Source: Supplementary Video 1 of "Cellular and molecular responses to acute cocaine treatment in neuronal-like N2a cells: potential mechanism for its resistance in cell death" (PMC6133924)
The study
The authors expose differentiated mouse Neuro-2a (N2a) neuronal-like cells to cocaine for up to 1 h, at low doses (nM to µM) and high doses (2-4 mM), and measure shape, viability, membrane currents, mitochondrial function, metabolism and antioxidants. They compare the results with rat C6 astroglia-like cells, which they studied earlier.

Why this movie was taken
It is the C6 half of a live comparison; a companion video shows N2a cells at the same dose. Rat C6 cells in culture are treated with 3 mM cocaine and filmed in a single view on an inverted phase contrast microscope, through a video camera fitted in place of one eyepiece, at a stated 14 frames per second. No fluorescent marker is described, and the orange tint is not described as a stain. No clock or scale bar is visible in the frames supplied; the magnification and the exact moment of cocaine addition relative to the first frame are not stated.

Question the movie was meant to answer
Does cocaine change the shape, position or arrangement of living C6 cells within minutes, and if so, when and how?

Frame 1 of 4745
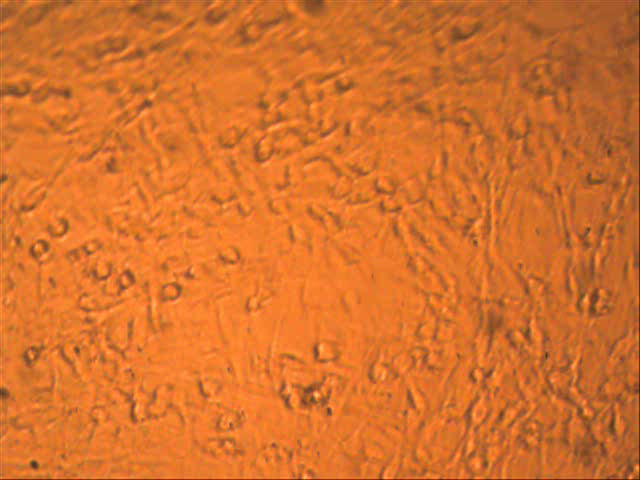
C6 cells are a rat glioma line with astroglia-like properties, and here they form a crowded adherent layer. Their shape is a balance: integrin adhesions grip the dish, actomyosin pulls inward, microtubules and intermediate filaments support the long processes, and ion pumps and channels hold cell volume steady. Most cells are in the spread state, with thin spindle bodies and long processes lying side by side in streams, some following neighbours over several cell lengths. This implies that adhesion and cytoskeletal tension are largely intact.

A minority are rounded, scattered singly or in small groups among the spread cells, and a few clumps look coarse and granular. The round cells could be in mitosis, weakly attached or injured; one unlabelled frame cannot separate these, nor show whether cocaine is already present, so they cannot be credited to the drug.

The experiment challenges this balance with 3 mM cocaine. At such doses, effects probably go beyond monoamine transporter block: cocaine is known to block sodium channels, and as a lipophilic weak base it can enter membranes and acidic organelles. Lost adhesion or energy supply should retract processes and round cells; failed volume control or organelle trapping should cause swelling or vacuoles. Unchanged streams would indicate short-term structural resistance.

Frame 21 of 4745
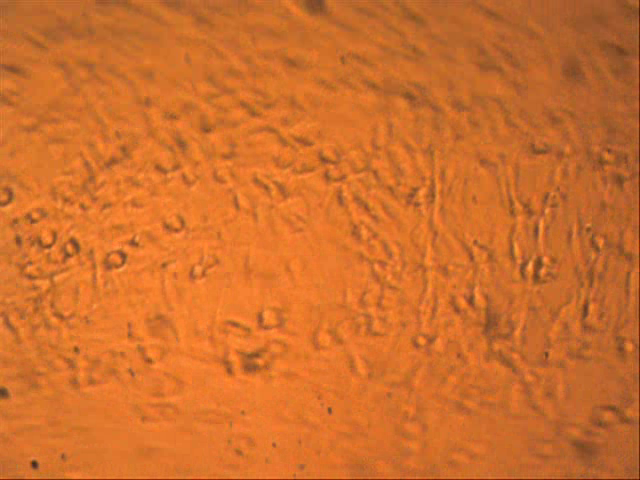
The C6 layer shows no detectable biological response over these roughly 1.4 s. The cells keep their neighbours and their arrangement: the scattered round cells, the paired rounded cells in the stream and the long parallel processes all shift together by the same distance and direction, while specks in the optics stay put. That is the dish moving relative to the microscope, not migration, since cells crawling by actin protrusion and adhesion turnover would move far more slowly and each along its own path.

The long process and cell outlines that fade at the edges of the view, and the softened granular clump, cannot be read as retraction or lysis, because focus was lost there in the same step. Where focus holds, spindle cells remain extended and round cells stay round, with no obvious swelling, so adhesion and volume control look intact. The jolt could come from handling or adding solution, but no frame shows the cocaine arriving.

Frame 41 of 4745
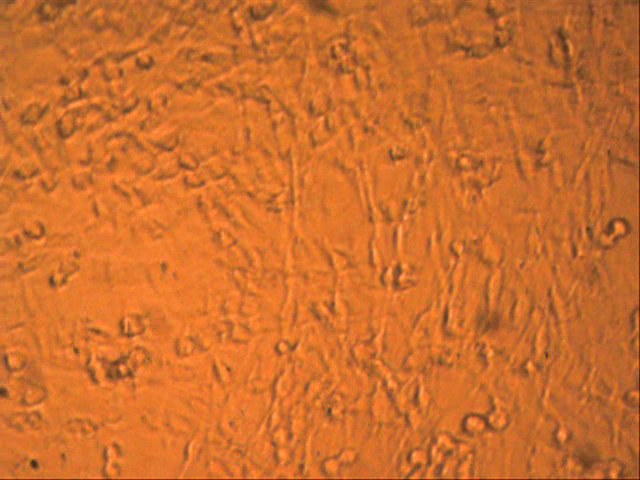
The C6 layer still shows no structural response; over these 1.4 s the dish slides again, almost all of it within the first 0.2 s, and then nearly settles as focus returns. The paired rounded cells in the stream, the long straight process and the granular clump keep their spacing, so adhesions held through the movement. The clump is sharp again, with rounded cells visible inside it, which supports reading its earlier softening as lost focus rather than lysis.

The bright-rimmed round cells, single, paired and clustered near the spindle streams, entered with the new area and did not round up here. Their rims mean tall, compact bodies with little contact with the dish; the pairs could be recent divisions, but loose or injured cells would look alike. Once settled, spindle cells show no retraction, blebbing or swelling. This steadier view is a better reference for later change, though whether cocaine is already present remains unknown.

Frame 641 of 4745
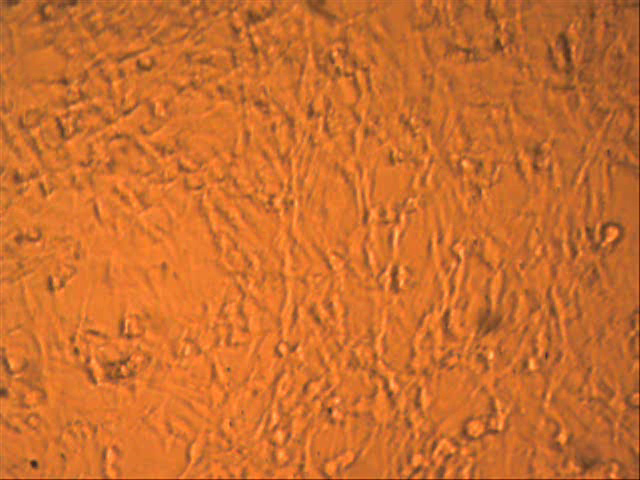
The C6 layer largely keeps its arrangement over about 43 s, but a slow separation has begun. From roughly 20 s the forked spindle cells creep toward the middle of the layer while the stream on their other side creeps the opposite way, so the space between them widens by about 7%. The granular clump and the distant bright round cell stay put, and opposed motion cannot come from the stage. The shift is only a fraction of a cell width, with no rounding or detachment, so adhesions are probably just starting to slip under the tension already stored in the layer.

Between about 6 and 13 s the whole field is nudged several times by a small shared amount and sharpens in a step, which suggests handling or refocusing. Solution could have been added then, but no frame shows it.

After that, thin processes keep emerging between the spindle cells and the round cells lose their crisp rims. Sinking focus would favour flat processes over tall bodies in this way, though a slow change in cell volume or shape cannot be separated. Process length and cell position remain the safer tests for cocaine.

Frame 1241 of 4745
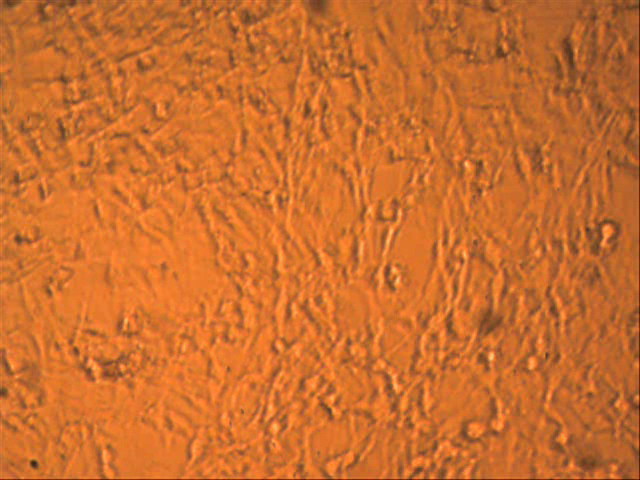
The C6 layer is now visibly drawing apart in its middle. Over about 43 s the forked spindle cells and the central cells behind them move together, up and away from the stream on their other side, and the distance between forked cells and stream grows by about a quarter. A smooth space opens between the two groups. A second, rounded patch emerges beneath the forked cells, faint at first, clearer from roughly halfway, then persistent, as the long straight process and the small round cell near its lower end shift off to one side. The granular clump and the distant bright round cell hardly move.

Neighbouring groups that travel in opposite directions while the space between them clears are best explained by tension exceeding adhesion, so that cells separate and expose bare dish. A swollen cell or bleb could look as smooth as the rounded patch, but it would not account for the wider one-sided movement of the centre. Most cells remain attached and extended.

The pace is rising: the central cells moved much less in the preceding interval. Cocaine could be responsible, but its arrival remains unmarked.

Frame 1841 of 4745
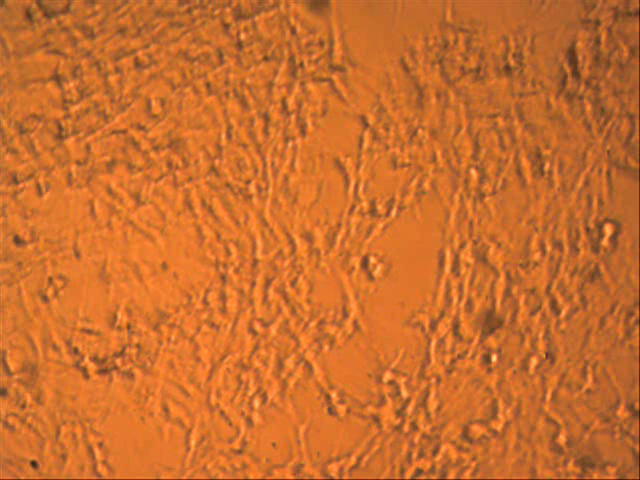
The C6 layer is now pulling apart: cells lose their grip on the dish but stay linked to one another, so they are drawn together into cords. The smooth area beside the forked spindle cells widens gradually, then more quickly in the second half of these 43 s. It extends downward toward other clear spaces, and another opens among the upper cells, where the cells to the right begin to slide down and away from it. The forked cells and the nearby round cell shift together away from the widening gap, and strands between openings look taut, while the granular clump moves only slightly and the distant bright round cell stays put, which rules out stage movement.

The irregular, spreading openings are exposed dish. Probably actomyosin tension already stored in the layer is outpulling weakened integrin adhesions, and each release loads its neighbours. Increased contractility, cell shrinkage or fluid flow could also contribute. Mass rounding or bursting is not evident. Cocaine is a plausible trigger, but its arrival remains unmarked.

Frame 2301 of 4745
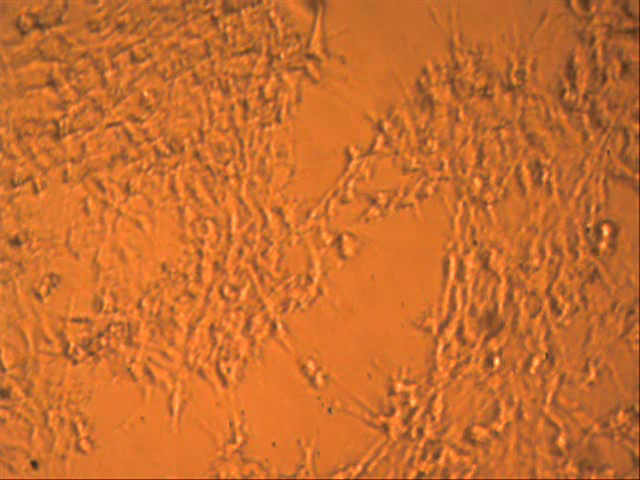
The C6 layer is retracting into separate sheets joined by cords, as cells keep losing their hold on the dish. Over about 33 s the gaps grow steadily and merge, raising the bare area from about 4% to 10% of the view: the central one opens into the clearing below, and the upper one joins the space above as the process tethering the upper-left sheet to the forked cells thins until barely traceable. The forked cells are drawn into an oblique bridge, while a strand carrying a few compact cells stretches across the lower gap.

Both sides of the gap recede. The central cells of the left side travel farthest, the granular clump is pulled the same way by about half as much, mostly late in the interval, and the upper cells of the right side slide downward at a speed that roughly doubles. The distant bright round cell moves only slightly. Movement in different directions weakens fluid flow and favours tension within the layer.

Fine threads fringe several edges; they are probably retraction fibres, membrane still anchored where cell bodies have withdrawn, so adhesion loss is incomplete. Sustained widening suggests continuing contraction or progressive adhesion failure rather than one elastic recoil. Widespread bursting is not visible. Cocaine remains a plausible but unproven trigger.

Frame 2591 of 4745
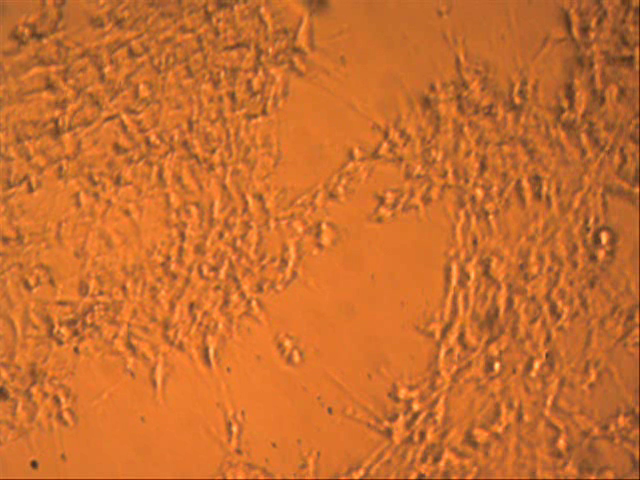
The C6 layer keeps contracting on both sides of the gap as more adhesions give way. Over about 21 s the left sheet's free edge recedes steadily up and away, carrying the granular clump with it. The far upper-left cells barely move, so the cells between crowd together, the span from interior to free edge shortening by about a tenth. The long process at the border becomes barely traceable, as expected if actomyosin shortens cells that are still joined. The right sheet yields too: its upper margin slides downward more than half as far as the left edge retreats, and only its lower corner largely holds.

The bridge between the sheets lengthens and thins under this opposed pull. In the lower gap, the thread linking the compact pair to the right sheet parts. Its stump stays extended without obvious recoil, and the pair continues with the left sheet, to which a fine process had joined it, so its remaining tether is on that side. The upper tether persists as a taut thread, thinned rather than broken.

Without widespread bursting, coordinated retraction fits better than immediate lysis; cell shrinkage could contribute. Cocaine's role remains unproven.

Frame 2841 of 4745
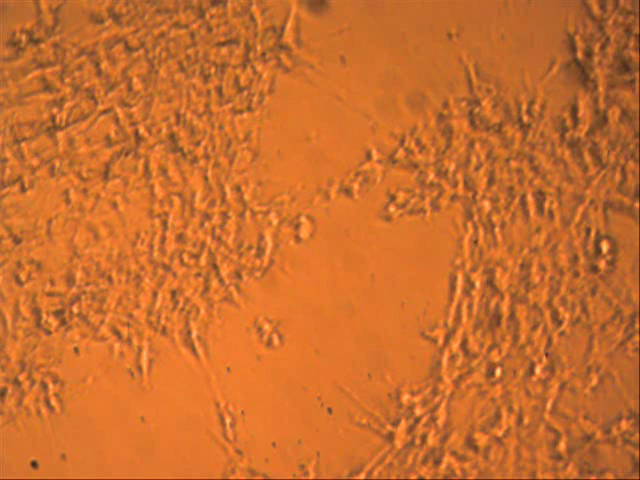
The C6 layer keeps contracting, and the bridge between the sheets starts to fail. Over about 18 s the left sheet recedes steadily, its upper corner included, while cells deep at the upper left barely move. Displacement that grows toward the free edge is what actomyosin shortening would give when pulling against a still-anchored interior.

About halfway through, the end of the bridge changes allegiance. Its cells had been held between the two pulls; they now move off with the right sheet, while the cells joining them to the left sheet are drawn out into fine strands without clearly breaking. The right sheet's upper margin, already sliding downward, retreats faster, by about half again, though its lower corner still largely holds. The upper tether also fades. The spindle cell trailing from the left sheet's lower edge is stretched by about a fifth, so its outer end is still gripping the dish.

The compact pair keeps pace with the left sheet, which supports a fine tether, though local flow could drag it. Cells remain recognisable, without widespread blebbing or bursting, so adhesion failure under tension still fits best; shrinkage could add to it, and cocaine's role is still unproven.

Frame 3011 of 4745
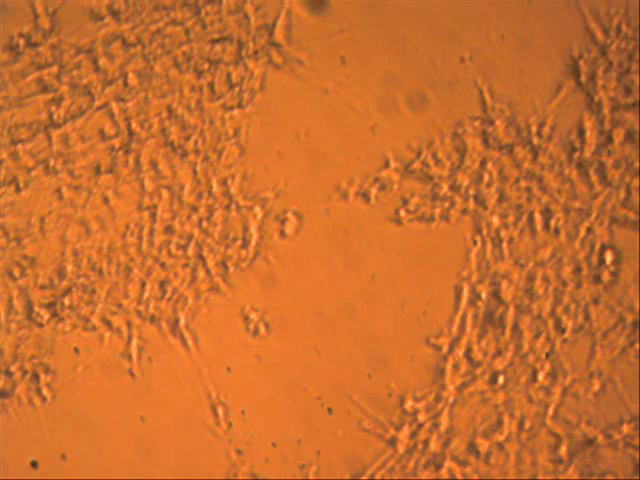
The C6 layer has now largely divided into two sheets contracting toward separate anchored regions. Over about 12 s the left sheet continues up and away from the gap, and the strands joining it to the bridge cells fade until they can no longer be followed, so this link has probably failed or become too thin to see. The remaining bridge cells retreat as a spur of the right sheet without an evident snap, which suggests the strands carried little load by the end.

The right sheet now moves faster than the left. Its upper margin speeds up by almost half and travels downward, the bright round cell continues the same way at a quickened pace, and the lower corner shifts least. Losing the opposing pull of the bridge, failing adhesions beneath the margin, or both could explain this. Upper-left cells stay nearly fixed, consistent with actomyosin shortening against surviving adhesions. The compact pair still follows the left sheet, and the upper tether remains faintly visible. The trailing spindle cell stops lengthening and its outer end starts to move, so its grip is slipping.

Widespread bursting is absent; shrinkage or local flow could contribute, and cocaine's role remains unproven.

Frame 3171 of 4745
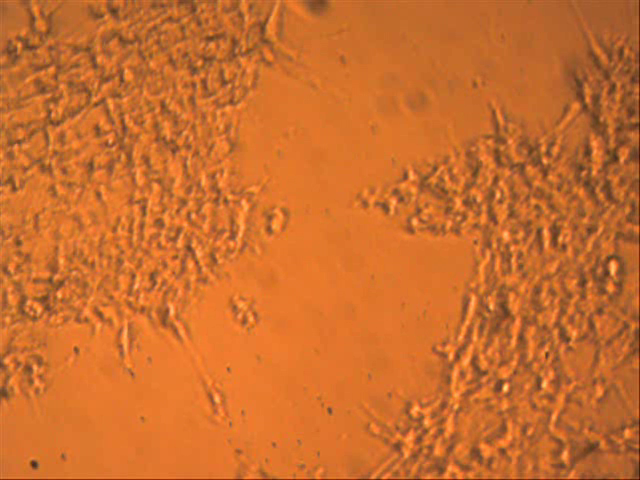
Each C6 sheet now contracts on its own. Over about 11 s the free margins keep retreating in opposite directions at a fairly steady pace, even though the bridge between them is gone. This fits actomyosin shortening within each sheet, with margin adhesions continuing to give way, and argues against a single fluid current.

In the right sheet the spur tip moves farther than its base, so the spur shortens by about 9% and its cells pack closer together. The bright round cell is carried downward, and the lower-left corner slips too, but only about a quarter as far as the upper margin, so an anchor there is weakened rather than lost. In the left sheet, the upper-left cells shift only slightly while the free edge recedes more, so some interior adhesion probably survives.

The upper tether can no longer be followed across the gap. What is left is a straight stub on the left sheet with no visible recoil, so it probably carried little load. The compact pair still travels with the left sheet. Cell outlines persist without widespread bursting; shrinkage may contribute, and cocaine's role remains unproven.

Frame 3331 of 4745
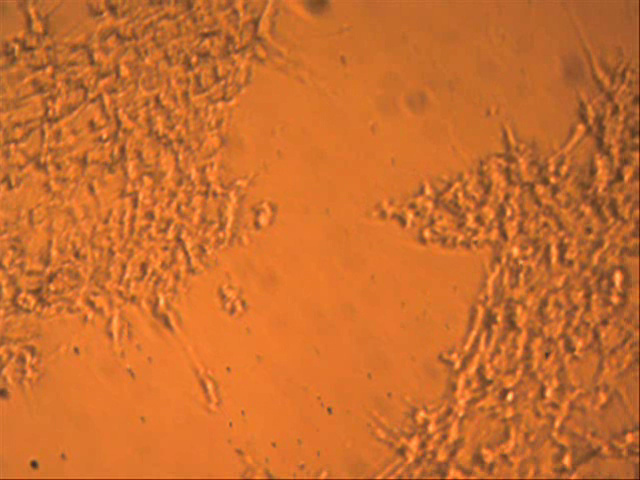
The C6 sheets keep contracting separately at a fairly steady pace over about 11 s, and the right sheet is still compacting from its spur inward. The spur's tip retreats about half again as far as its base, so the spur loses nearly another tenth of its length and its cells are packed more tightly. Movement is large along the upper margin and at the spur tip, smaller at the bright round cell and slight at the lower-left corner, as expected if actomyosin pulls toward a region still held by adhesions. The free side between upper margin and lower corner shortens by about 4%.

In the left sheet, the upper-left cells move little while the free edge recedes. The spindle cell trailing from its lower edge moves without obvious stretching, so its far end probably has little grip left. The compact pair moves slightly farther than the nearby margin, which suits a shortening tether, though local flow could add to it.

Cell outlines persist without widespread bursting. Shrinkage may contribute, and cocaine's role remains unproven.

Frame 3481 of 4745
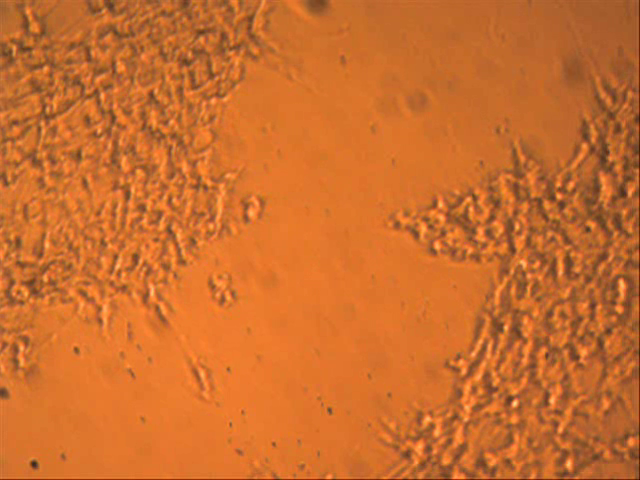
Both C6 sheets keep shortening toward regions that still grip the dish over about 11 s, but the right sheet has begun to slow, by roughly 10-15% from the preceding interval. It shows the strain most clearly. Its spur and upper margin retreat farthest, the elongated cells along its free side move less the lower they lie, and the lower-left corner barely shifts. That edge has therefore lost several percent of its length. Cells within it are probably being shortened by actomyosin as their adhesions slip, although elastic recoil of an already stretched sheet, freed by peeling, would give the same gradient and would also be expected to slow.

The spur's tip now moves only slightly more than its base, so its own compaction has eased and it is carried more nearly as a block. In the left sheet, the granular clump, lower margin and trailing spindle cell are drawn up and inward together, while the upper-left cells hardly move. The small detached-looking clusters follow the retreating margin, consistent with fine tethers or local drag.

Widespread blebbing or bursting is still not evident; shrinkage may contribute, and cocaine's role remains unproven.

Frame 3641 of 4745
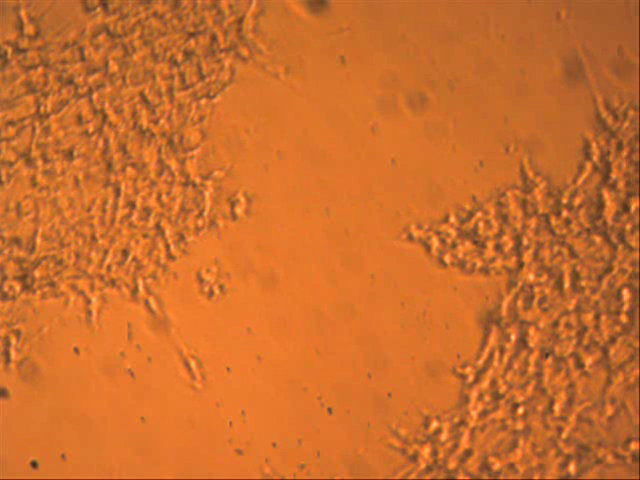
Both C6 sheets keep shortening over about 11 s, and the left sheet abruptly changes course. About a third of the way through, its upward movement stops and it goes on almost purely sideways, while its upper-left cells, which had only crept, nearly double their speed. A whole sheet turning together suggests that an attachment above, probably outside the view, gave way and that the interior hold on the dish is loosening. The right sheet shows no such turn, so the stage did not move.

Individual cells at the margins show where grip remains. At the upper edge of the right sheet, a cell body is carried downward while its long, straight process stays stretched out behind it, so the far end is probably still held by adhesions and acts as a retraction fibre. The spindle cell trailing from the left sheet does the opposite: its outer end moves inward farther than its attached end, so it shortens modestly, as expected if its far adhesions have slipped and actomyosin or elastic recoil is reeling it in.

The right sheet's spur and upper margin still retreat farthest, and its lower-left corner slips by about half as much. The compact pair and small cluster again follow the left margin. Cells persist without widespread blebbing or bursting; shrinkage may contribute, and cocaine's role remains unproven.

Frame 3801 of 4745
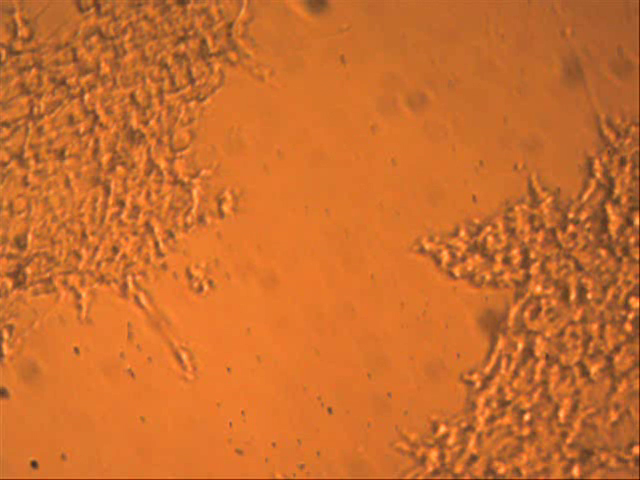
Both C6 sheets keep shortening over about 11 s, the left one a little more slowly than before, and some of the remaining grip is yielding. At the upper edge of the right sheet, a small bead far out along the straight process now travels with the cell body over about the same distance. I placed the anchor too close: that stretch is being reeled in, so any remaining attachment must lie farther out or is slipping.

The strain gradient persists. The upper margin and spur retreat most, while the lower-left corner slips about half as far, so the free side shortens by nearly 5%. Actomyosin shortening against partial adhesion would do this, as would elastic recoil.

In the left sheet, movement remains mostly sideways, and the upper-left cells keep drifting inward at the higher speed they took up when the sheet changed direction, covering more than half the distance of the free margin. The interior hold has therefore not recovered. The trailing spindle cell shortens further. The compact pair and small cluster still follow. Cells stay recognisable, without widespread blebbing or bursting; shrinkage may contribute, and cocaine's role remains unproven.

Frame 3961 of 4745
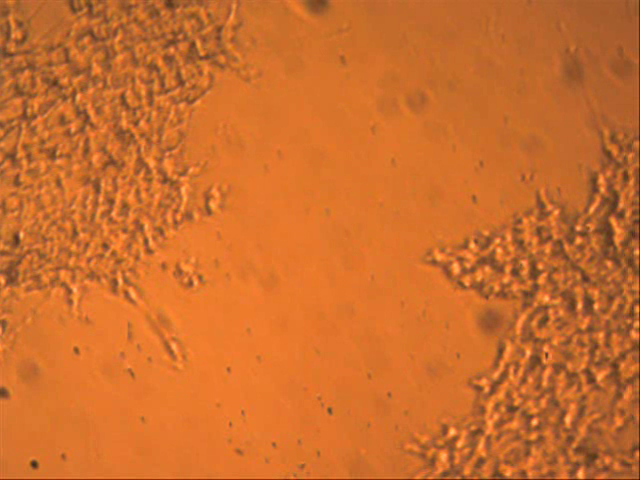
The C6 sheets keep shortening over about 11 s, the right one gradually slowing, and their remaining holds are giving way further. At the upper edge of the right sheet, the bead on the straight process now moves farther than the cell body, so the process is shortening. Its outer attachment has probably slipped, letting cortical tension or elastic recoil reel it in.

The spur and upper margin still retreat farthest, but the lower-left corner now slips sideways by more than half as far. This sheet is therefore increasingly dragged as a whole toward adhesions outside the view. It has not stopped compacting, though: the corner moves sideways while the upper margin mainly descends, so the free side again shortens by nearly 5%.

In the left sheet, the upper-left cells again creep inward, though less than the free margin, which supports a loosening interior hold. The trailing spindle cell is drawn in and shortens by about 7%, and the compact pair and small cluster follow, by fine tethers or local drag. Cells remain recognisable without widespread blebbing or bursting. Shrinkage may contribute, and cocaine's role remains unproven.

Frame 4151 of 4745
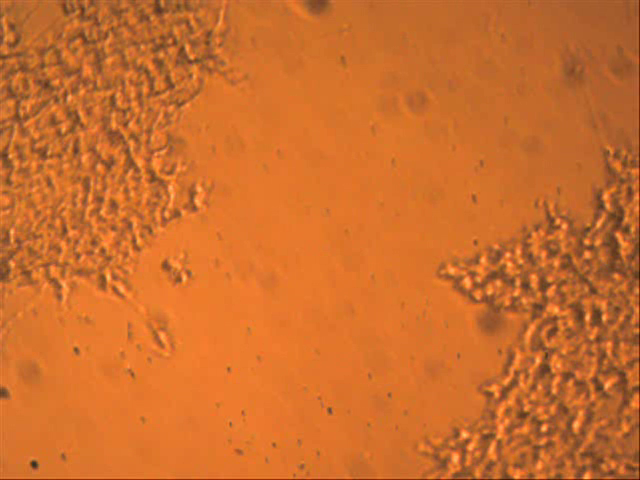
Both C6 sheets keep shortening over about 14 s, slightly more slowly than before, each converging on a region outside the view. In the right sheet, the lower-left corner slides sideways about as far as the spur tip but hardly moves downward, while the spur and upper margin still descend. The sheet is therefore slipping as a whole and also compacting along its free side, which loses roughly 5% of its length. Actomyosin shortening with failing adhesions would produce both motions, and elastic recoil could contribute.

The left sheet's upper margin now retreats nearly sideways while the trailing spindle cell's tip is also drawn upward and shortens slightly, so this sheet, too, converges rather than simply drifting. The compact pair and small cluster follow its margin. The right sheet's long upper process stays straight as it shortens, which suggests residual tension. Cells remain recognisable without widespread blebbing or bursting; shrinkage may contribute, and cocaine's role remains unproven.

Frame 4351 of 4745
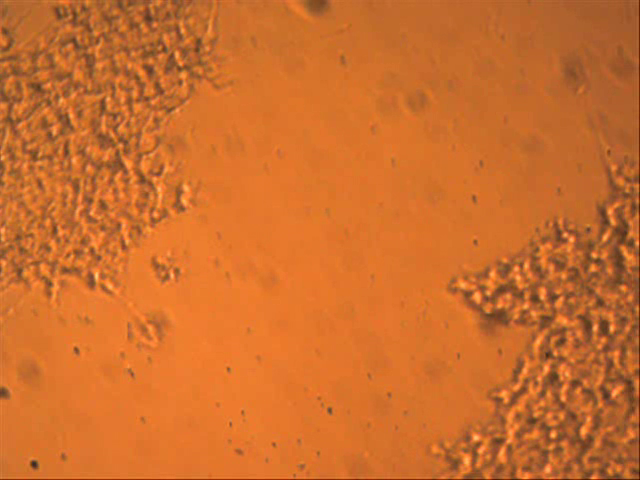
Both C6 sheets keep drawing in over about 14 s, with the right sheet still losing a little speed, and each is compacting as well as sliding. In the right sheet, the upper margin and spur descend by similar amounts, and the lower-left corner slips sideways with almost no descent, so the free side shortens by roughly 5%, and by about 8% in its lower part below the spur. The cells are therefore still being packed together while their hold on the dish slips, most simply by actomyosin shortening, although elastic recoil would also fit. A bead on the long upper process comes down with the margin, so that process is being hauled along rather than firmly anchored.

The left sheet now retreats mostly sideways. Its upper margin dips slightly while the trailing spindle cell's tip rises and its process shortens by about 5-10%, which strengthens the case for convergence over flow. The compact cluster keeps following. Cells remain recognisable without widespread blebbing or bursting; shrinkage may contribute, and cocaine's role remains unproven.

